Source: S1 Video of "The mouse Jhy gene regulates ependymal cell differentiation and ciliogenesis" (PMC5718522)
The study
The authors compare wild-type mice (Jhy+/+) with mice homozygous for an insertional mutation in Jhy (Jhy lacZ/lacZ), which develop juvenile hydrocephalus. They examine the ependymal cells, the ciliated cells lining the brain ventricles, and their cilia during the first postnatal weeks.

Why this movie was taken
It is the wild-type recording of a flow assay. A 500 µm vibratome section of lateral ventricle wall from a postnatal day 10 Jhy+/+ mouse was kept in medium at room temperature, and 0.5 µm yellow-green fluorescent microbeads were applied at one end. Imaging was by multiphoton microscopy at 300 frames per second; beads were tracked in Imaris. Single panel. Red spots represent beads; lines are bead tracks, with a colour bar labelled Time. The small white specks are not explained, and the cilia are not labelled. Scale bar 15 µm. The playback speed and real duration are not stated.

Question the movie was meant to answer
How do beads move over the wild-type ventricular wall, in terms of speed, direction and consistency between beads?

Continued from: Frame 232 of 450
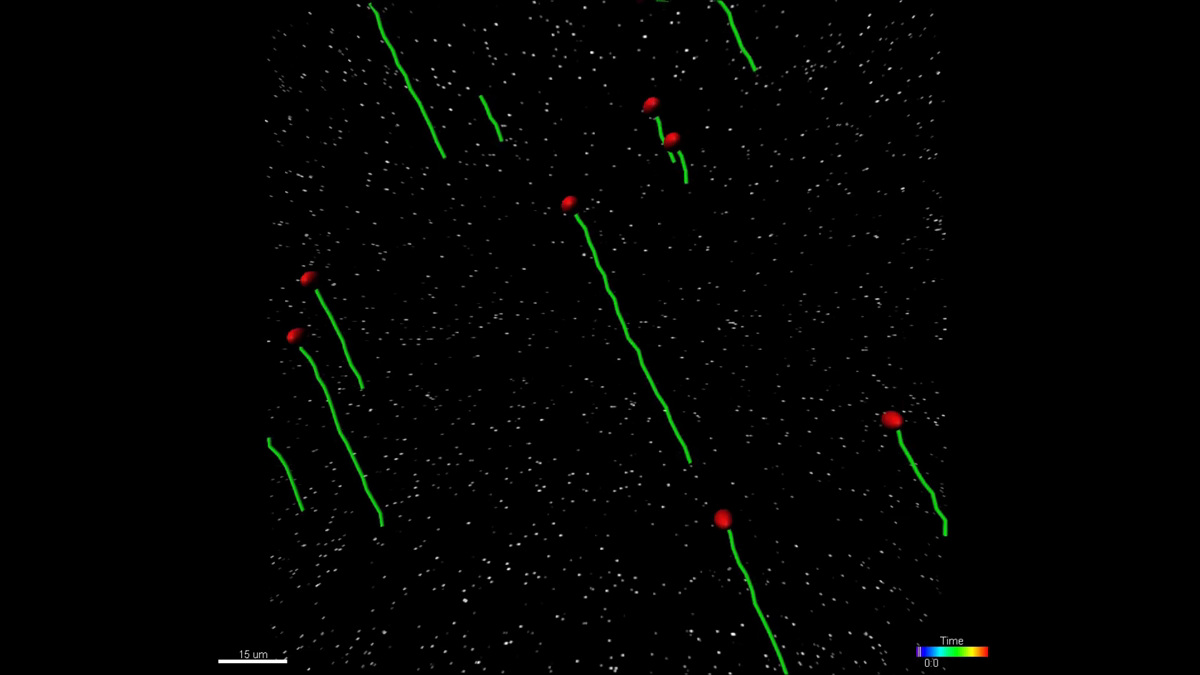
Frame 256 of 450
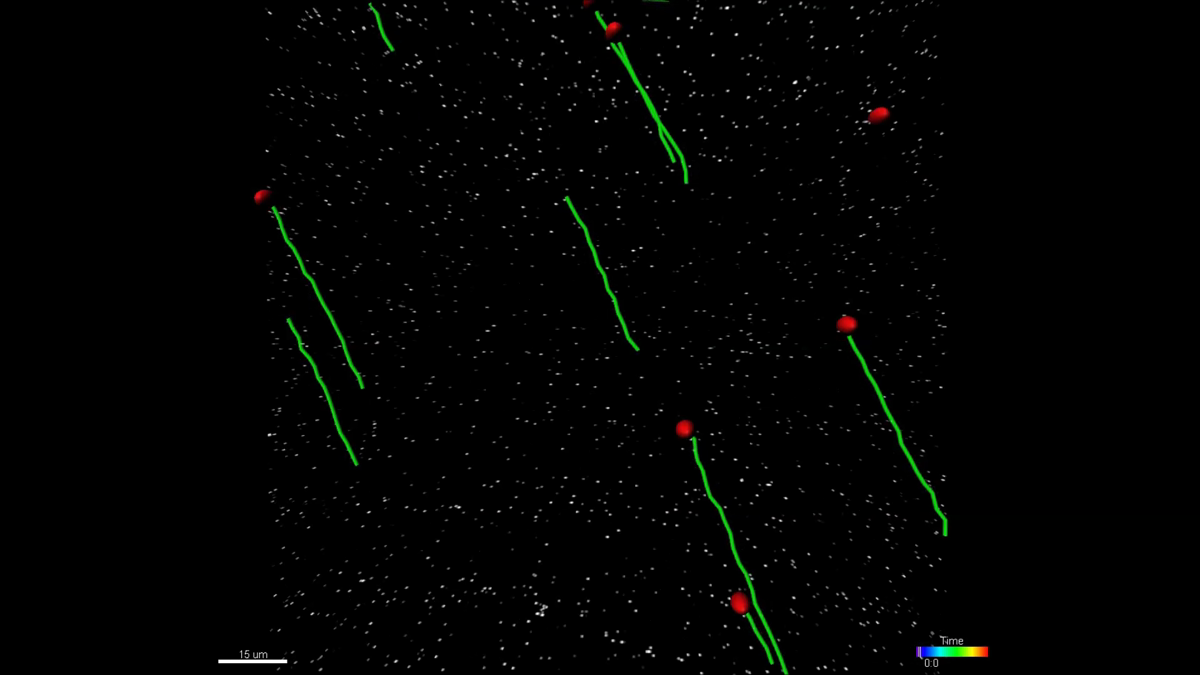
The ependymal current keeps its heading, but the lane of fast flow now looks less like a fixed patch of strong pumping. Four beads followed throughout cover about 21 to 28 µm without reversing, with headings within roughly 10°.

The follower that had been fastest slows to about 22 µm, over wall where its leader had still run fast. That weakens a local-tuft explanation and makes a change in bead height, or pumping that varies over time, more likely. Meanwhile, a bead entering upstream about 2 µm from the same path is fastest, covering roughly 15 µm while the follower makes 10, so fluid there can still move quickly.

The tandem pair travels 8 to 9 µm apart on paths that nearly merge, so both beads probably ride the same streamline at similar depth. Neither slows appreciably, even though longer-tracked beads crossed the downstream wall more slowly; the leading one leaves the downstream edge just before the interval ends. Two other beads vanish, one mid-field after slowing and one near the side edge, probably out of focus, since the flow continues around them. Background flow remains possible.

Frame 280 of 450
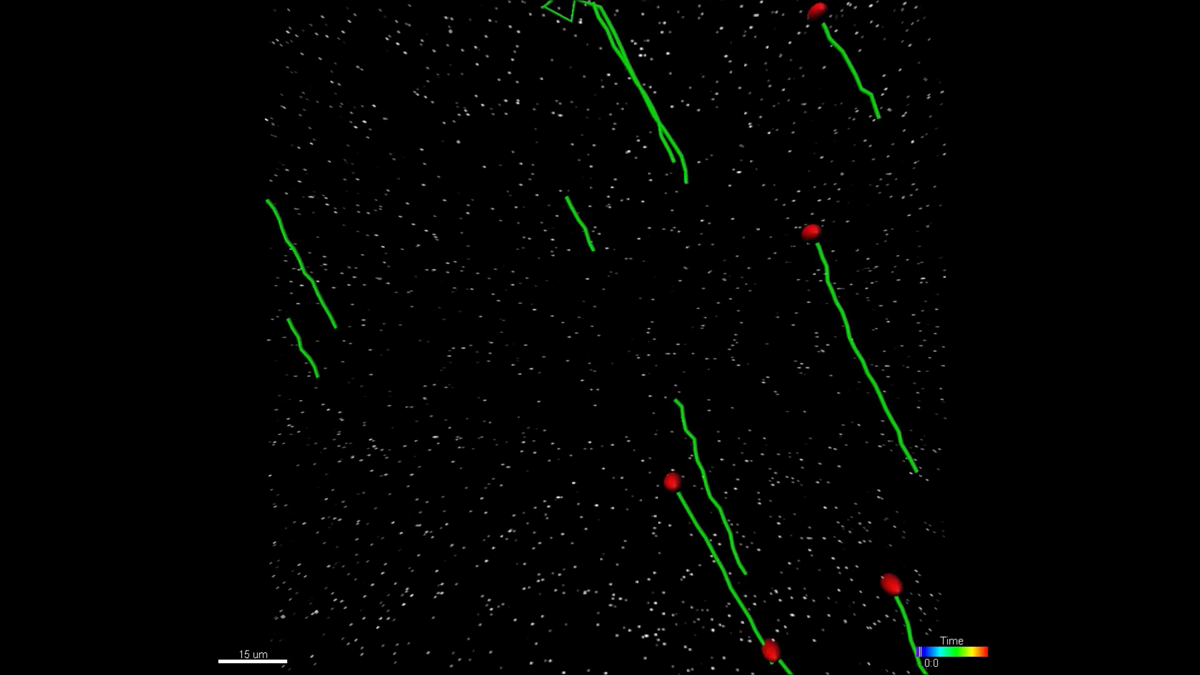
The ependymal current continues in one direction, and the fast lane now fits differences in bead height better than a fixed patch of strong pumping. Three beads followed throughout cover about 22, 27 and 31 µm with headings within roughly 10°. The fastest is again the recent arrival from upstream. It entered within about 2 µm of the slowing follower's path, but their paths have since separated to more than 5 µm, so the two beads were not riding one streamline.

The follower lagged, moving about 5 µm while the newcomer made 8, then vanished mid-field after a short sideways step. Beads lost mid-field so far have, like it, ended slower than they began, whereas most beads that ran off the downstream edge kept their pace. That contrast is what a gradual drift out of focus into slower fluid would give.

Two more beads enter upstream on the common heading, one almost on the newcomer's path. A bead reaching the downstream edge leaves a zigzag track; with no other bead turning back, this is probably a tracking mislink rather than an eddy. Background flow remains possible.

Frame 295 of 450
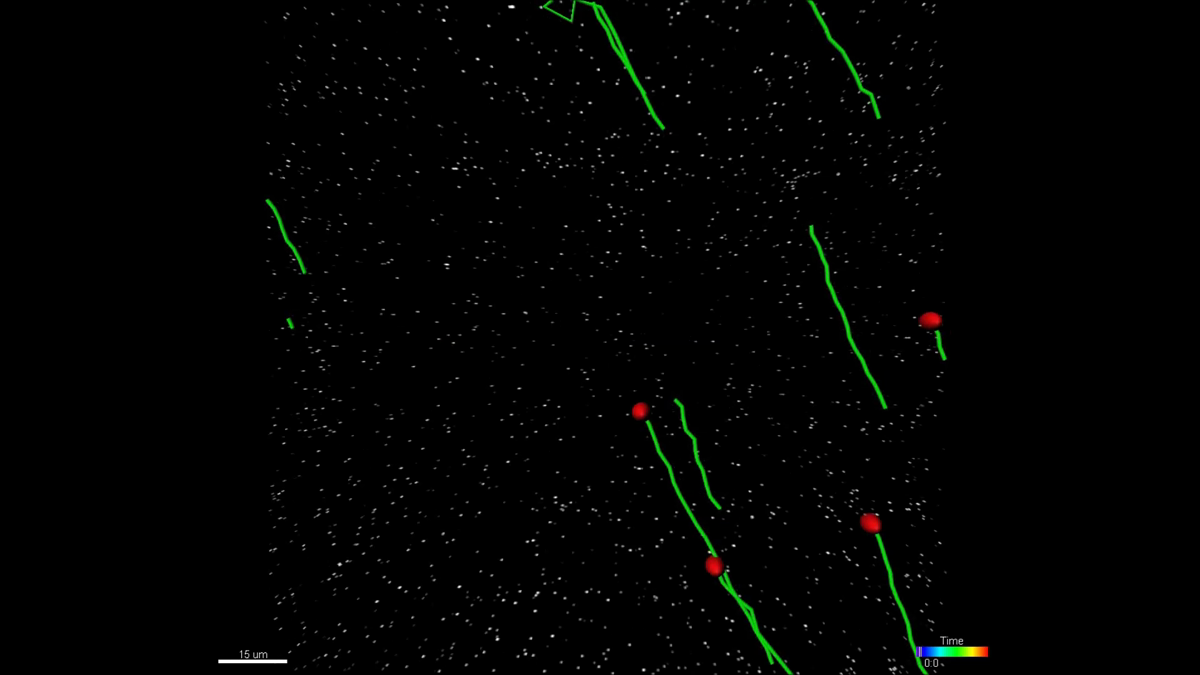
The ependymal current still runs one way, but its speed now spans about 1.6-fold, the widest so far. The newest bead in the fast lane covers about 22 µm, the bead ahead of it 17 µm and one nearer the side edge 14 µm, with headings within about 15°. The newest bead makes a sideways kink, then settles within about 1 µm of the leader's path and closes the gap by about 5 µm.

Successive beads entering this lane have repeatedly been the fastest, which could mean that fluid over this upstream stretch moves faster. Yet each of them has then slowed, and beads first detected far downstream have also started fast, so the lane is not needed to explain most of the pattern. Beads probably enter the focal layer in faster fluid and sink or rise into slower fluid as they travel. This newest bead is exceptionally quick, at about 4.5 µm per time step, so stronger pumping here may still add to the effect.

A new bead near the side edge moves about 9 µm on the common heading, matching the slow bead there, which hints at a slower region. Another vanishes mid-field after a short step of about 2 µm, again probably by leaving focus. Background flow remains possible.

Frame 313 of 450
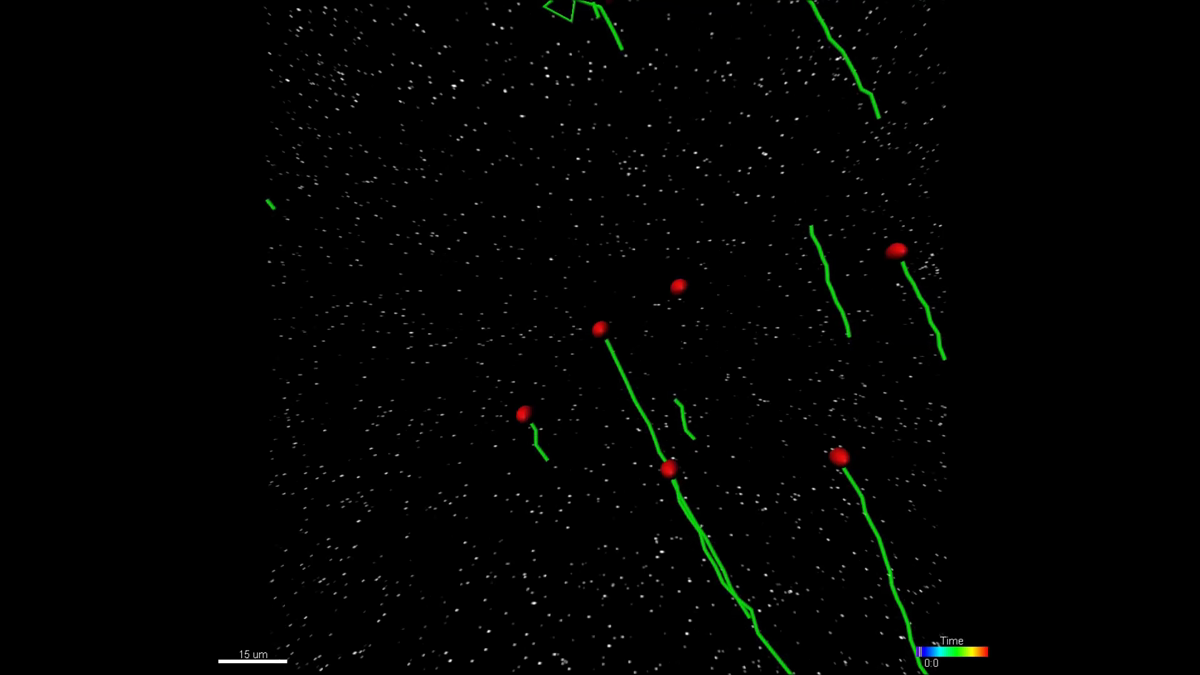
The ependymal current stays tightly aligned, and its speed appears to depend more on the individual bead than on the place. The four beads followed throughout move on headings within about 3°, covering about 24 and 20 µm in the fast lane but only 16 to 17 µm nearer the side edge. The follower slows by roughly a tenth as it leaves the upstream stretch. A local fast zone would predict that, but so would the gradual slowing shown by most beads before it. It still outpaces its leader over almost the same path, closing the gap by another 3 µm or so, so bead height or pumping that changes over time must contribute.

A bead newly tracked about 23 µm to the other side of this lane covers 11 µm on the common heading, matching the follower over the same period. Fast flow is therefore not confined to one lane, and a fresh bead again starts fast. The side-edge region may be truly slower, through weaker tufts, bead height or the shape of a background flow, since a bead recently detected there did not start fast. A further bead has only just appeared.

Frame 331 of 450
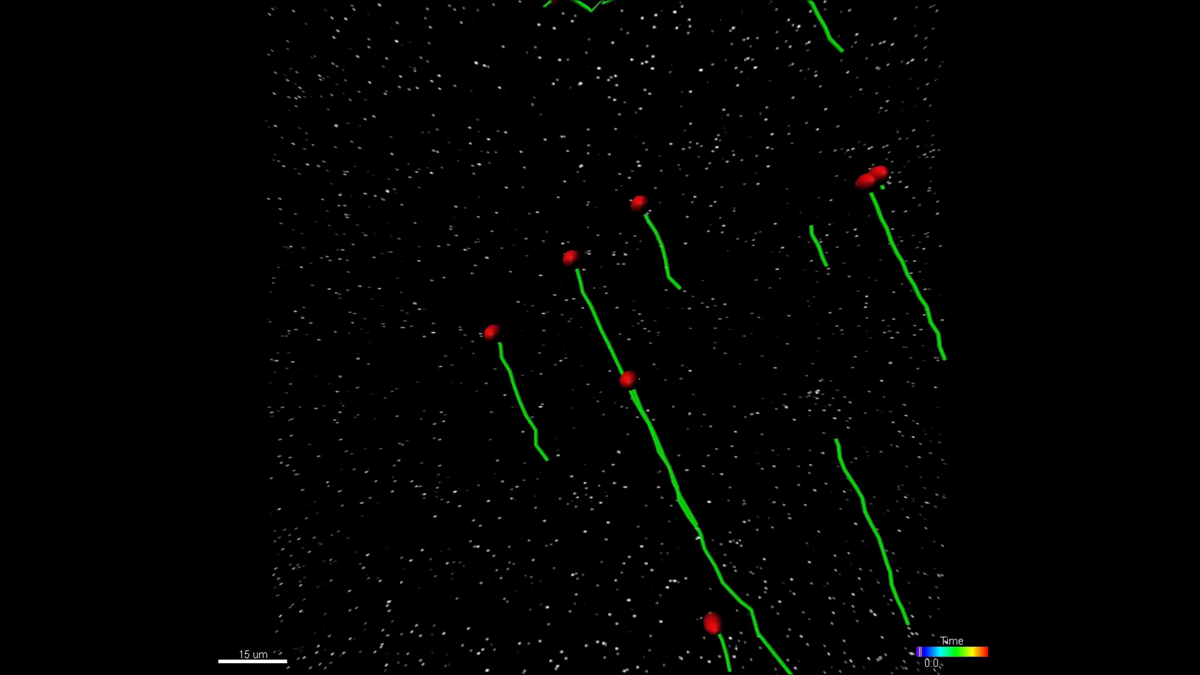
The ependymal current stays closely aligned, with five beads followed throughout on headings within about 7°, but the leader's slowing now looks specific to that bead or to a narrow strip. It covers about 17 µm, down from 20, while beads on either side make 19 and 20 µm and the follower about 22, closing the gap by nearly 5 µm. A broad downstream zone of weak pumping should slow them all, so the leader, the bead tracked longest, more probably changed height, although local tufts could contribute.

Fast flow is also broader than one lane: a bead entering upstream, about 9 µm beside the follower's earlier path, keeps pace with it.

Near the side edge, one bead still moves about 17 µm. Another lags, takes a step of roughly 1.5 µm and vanishes, again consistent with leaving focus. A marker now touching the remaining one moves with it; this could be a second bead or one detection split in two. Background flow remains possible.

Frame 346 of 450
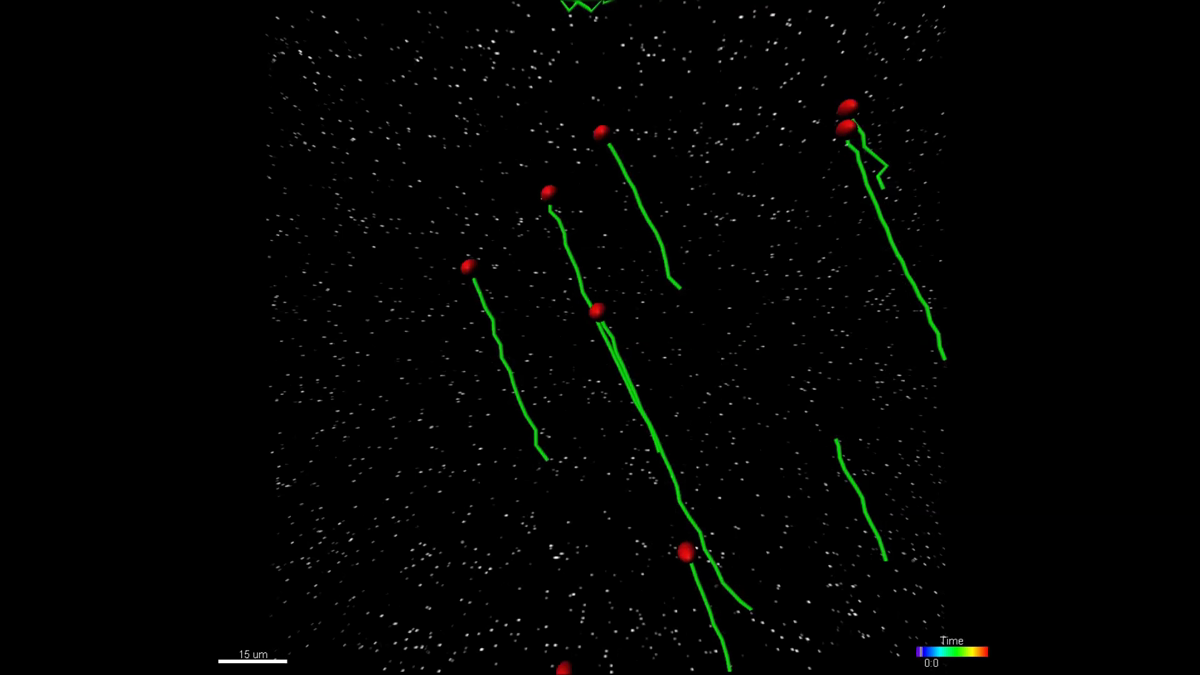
The ependymal current keeps running one way, and the slow side-edge region now looks less like a simple property of the wall there. The six beads followed throughout with settled tracks keep headings within about 10°. Five cover 15 to 17.5 µm, but the side-edge bead covers only about 12. The marker touching it steps sideways, joins the common heading and pulls ahead to nearly 5 µm away, so it is probably a second bead rather than a split detection. Two such close beads moving at different speeds suggest different heights above the cilia. The newcomer's sideways step may be an error from overlapping detections.

In the fast lane, the follower gains only about 1.5 µm on its leader. Its pace of about 1.1 µm per movie frame now matches the leader's earlier pace over roughly the same wall, which a local effect from tufts or flow shape could produce. But the follower has slowed continuously since it entered, as other long-tracked beads have, so the match need not come from that wall. A new bead has just entered upstream. Background flow remains possible.

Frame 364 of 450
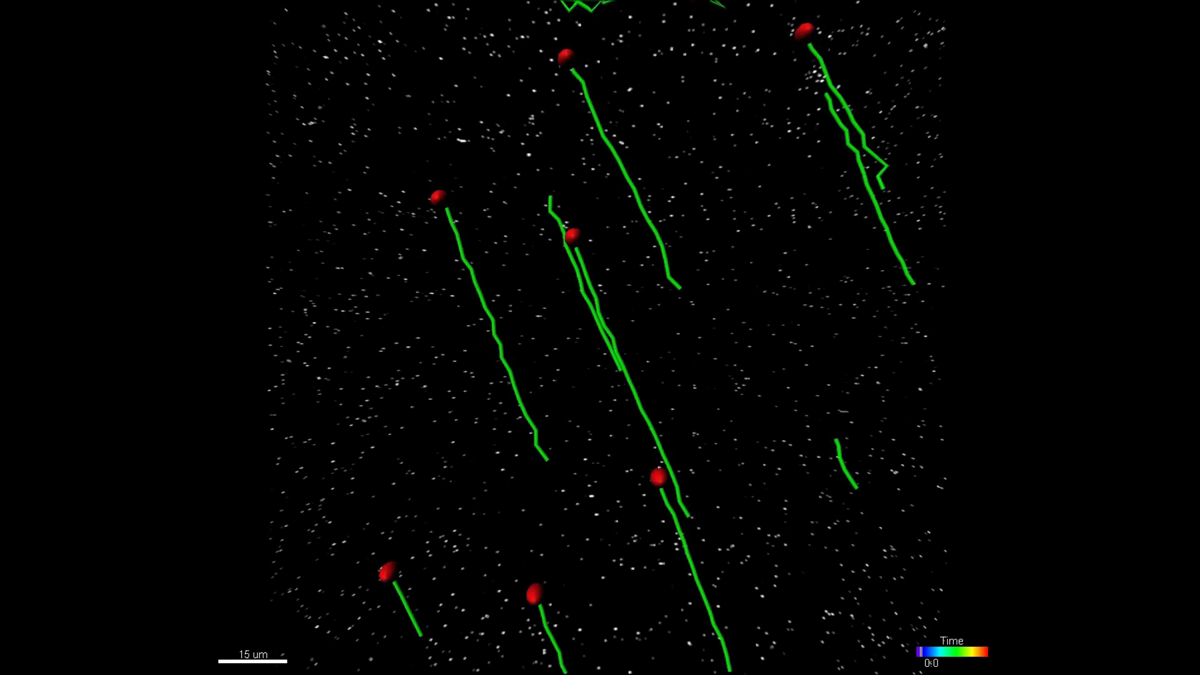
The ependymal current keeps its direction, and its speed has evened out. The six beads followed throughout cover about 16.5 to 19 µm, roughly a 1.15-fold spread, with headings within about 11°. The fastest is now the newer bead near the side edge, so the earlier idea that this wall is slow because of weaker tufts looks wrong. Its neighbour lagged on almost the same path, covering about 9.5 µm to the newcomer's 12.5, then lost its marker. Loose bright specks remain about where it should have travelled, so it probably dimmed or defocused as it changed height above the cilia.

In the former fast lane, the leader vanished at once after slowing, while the follower moves about 17 µm, no faster than beads on either side. The lane's advantage has therefore faded here, whether from bead height, tufts or flow shape.

A bead newly tracked upstream moves about 16 µm on the common heading, extending the flow to unsampled wall. Background flow remains possible.

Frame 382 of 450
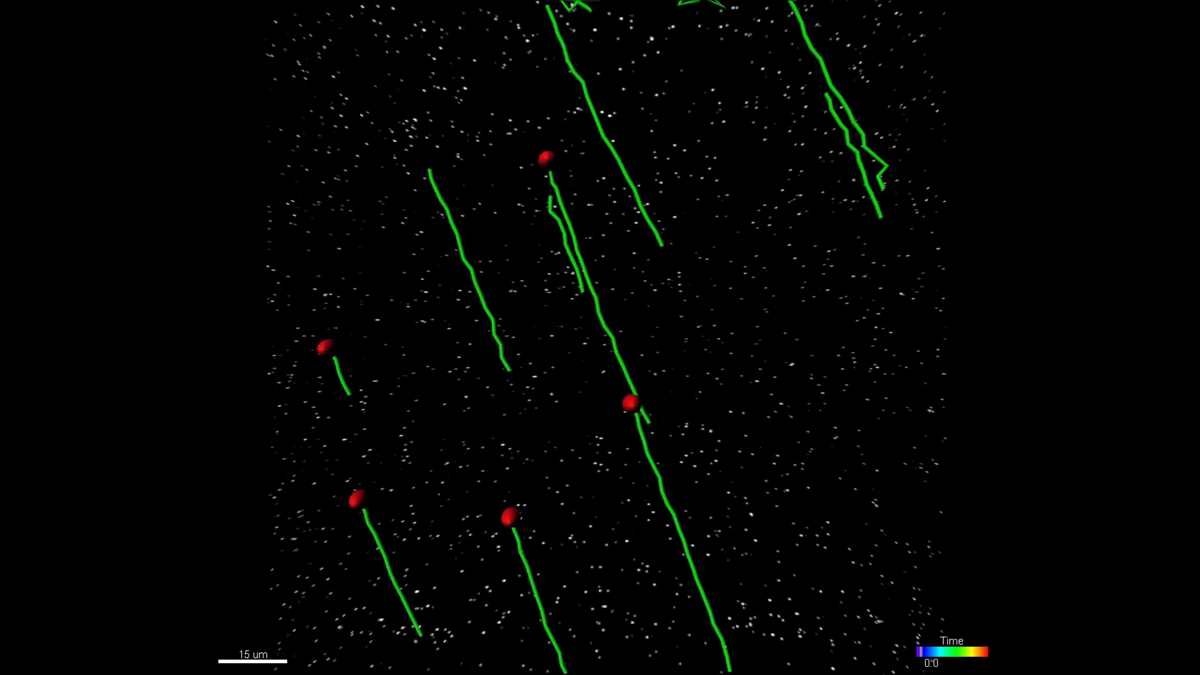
The ependymal current is now at its most uniform: four beads spread over more than 50 µm of wall each cover about 17 to 18 µm, with headings within about 5°. If the cilia drive this flow, it probably reflects viscous coupling averaging the output of many tufts.

The bead following the former fast lane now moves about 17 µm over wall where its predecessor covered 21 to 22, on a path converging from about 4 to 1 µm away. The predecessor also passes within about 1 µm of where its own leader vanished, without slowing. Both observations weaken the idea of a fixed strong or weak patch of tufts and favour bead height or flow that varies over time.

A bead newly tracked near the side edge moves about 11 µm, keeping pace with the others, so that wall is not consistently slow. One bead vanishes mid-field after only a slight lag, probably defocusing; two leave downstream. Background flow remains possible.

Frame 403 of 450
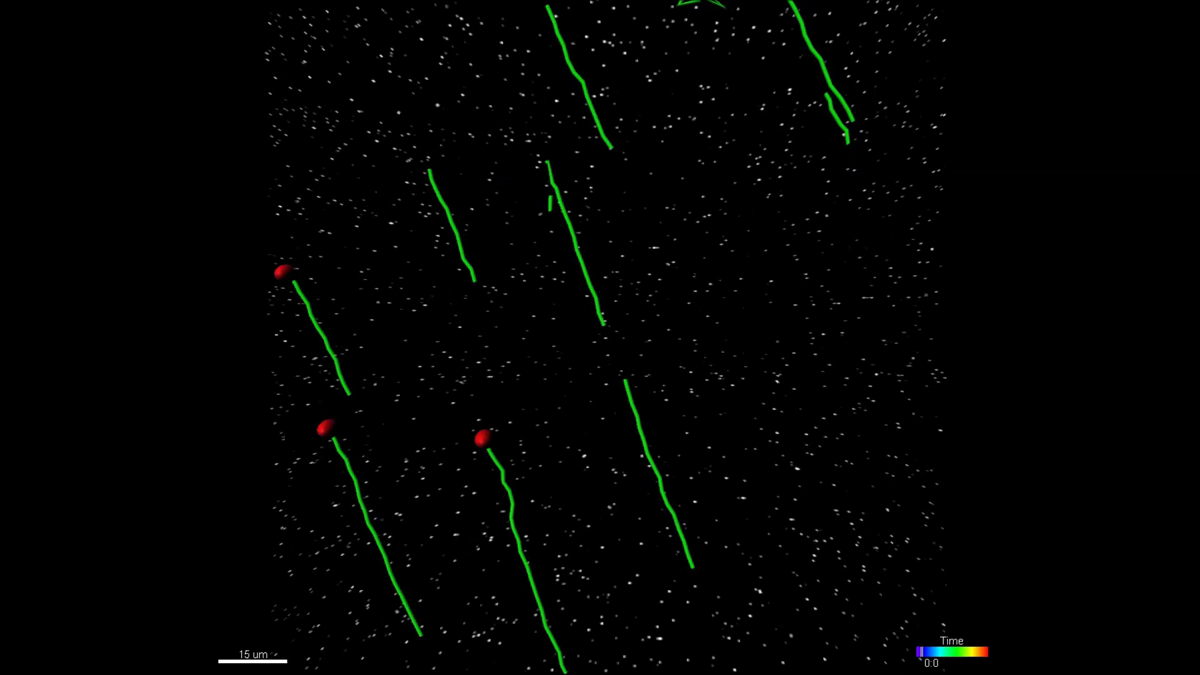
The ependymal current keeps flowing one way, but the remaining beads slow and their direction varies a little more from place to place. The three beads followed throughout cover about 17 to 19 µm with headings within roughly 11°, compared with 5° before. Allowing for the longer interval, the two entering earliest have slowed by about 12 to 16%, while the most recently detected bead, nearest the side edge, has barely slowed and is now the fastest. That bead also angles most toward the edge, further evidence against a consistently slow region there.

A bead farther in first runs almost straight for several micrometres, then swings back obliquely. Differently angled tufts, a change in height or successive tracking errors could produce this bend, so it does not show a lasting alignment defect.

Two beads vanish mid-field: one almost halts before disappearing, while the other covers about 5.5 µm at nearly the pace of its neighbours. That second bead shows no abrupt lag, but it too had slowed by about a fifth since it entered, so loss here follows gradual slowing even where no sudden stop is seen. With no new beads, much of the wall is now unsampled, and background flow remains possible.

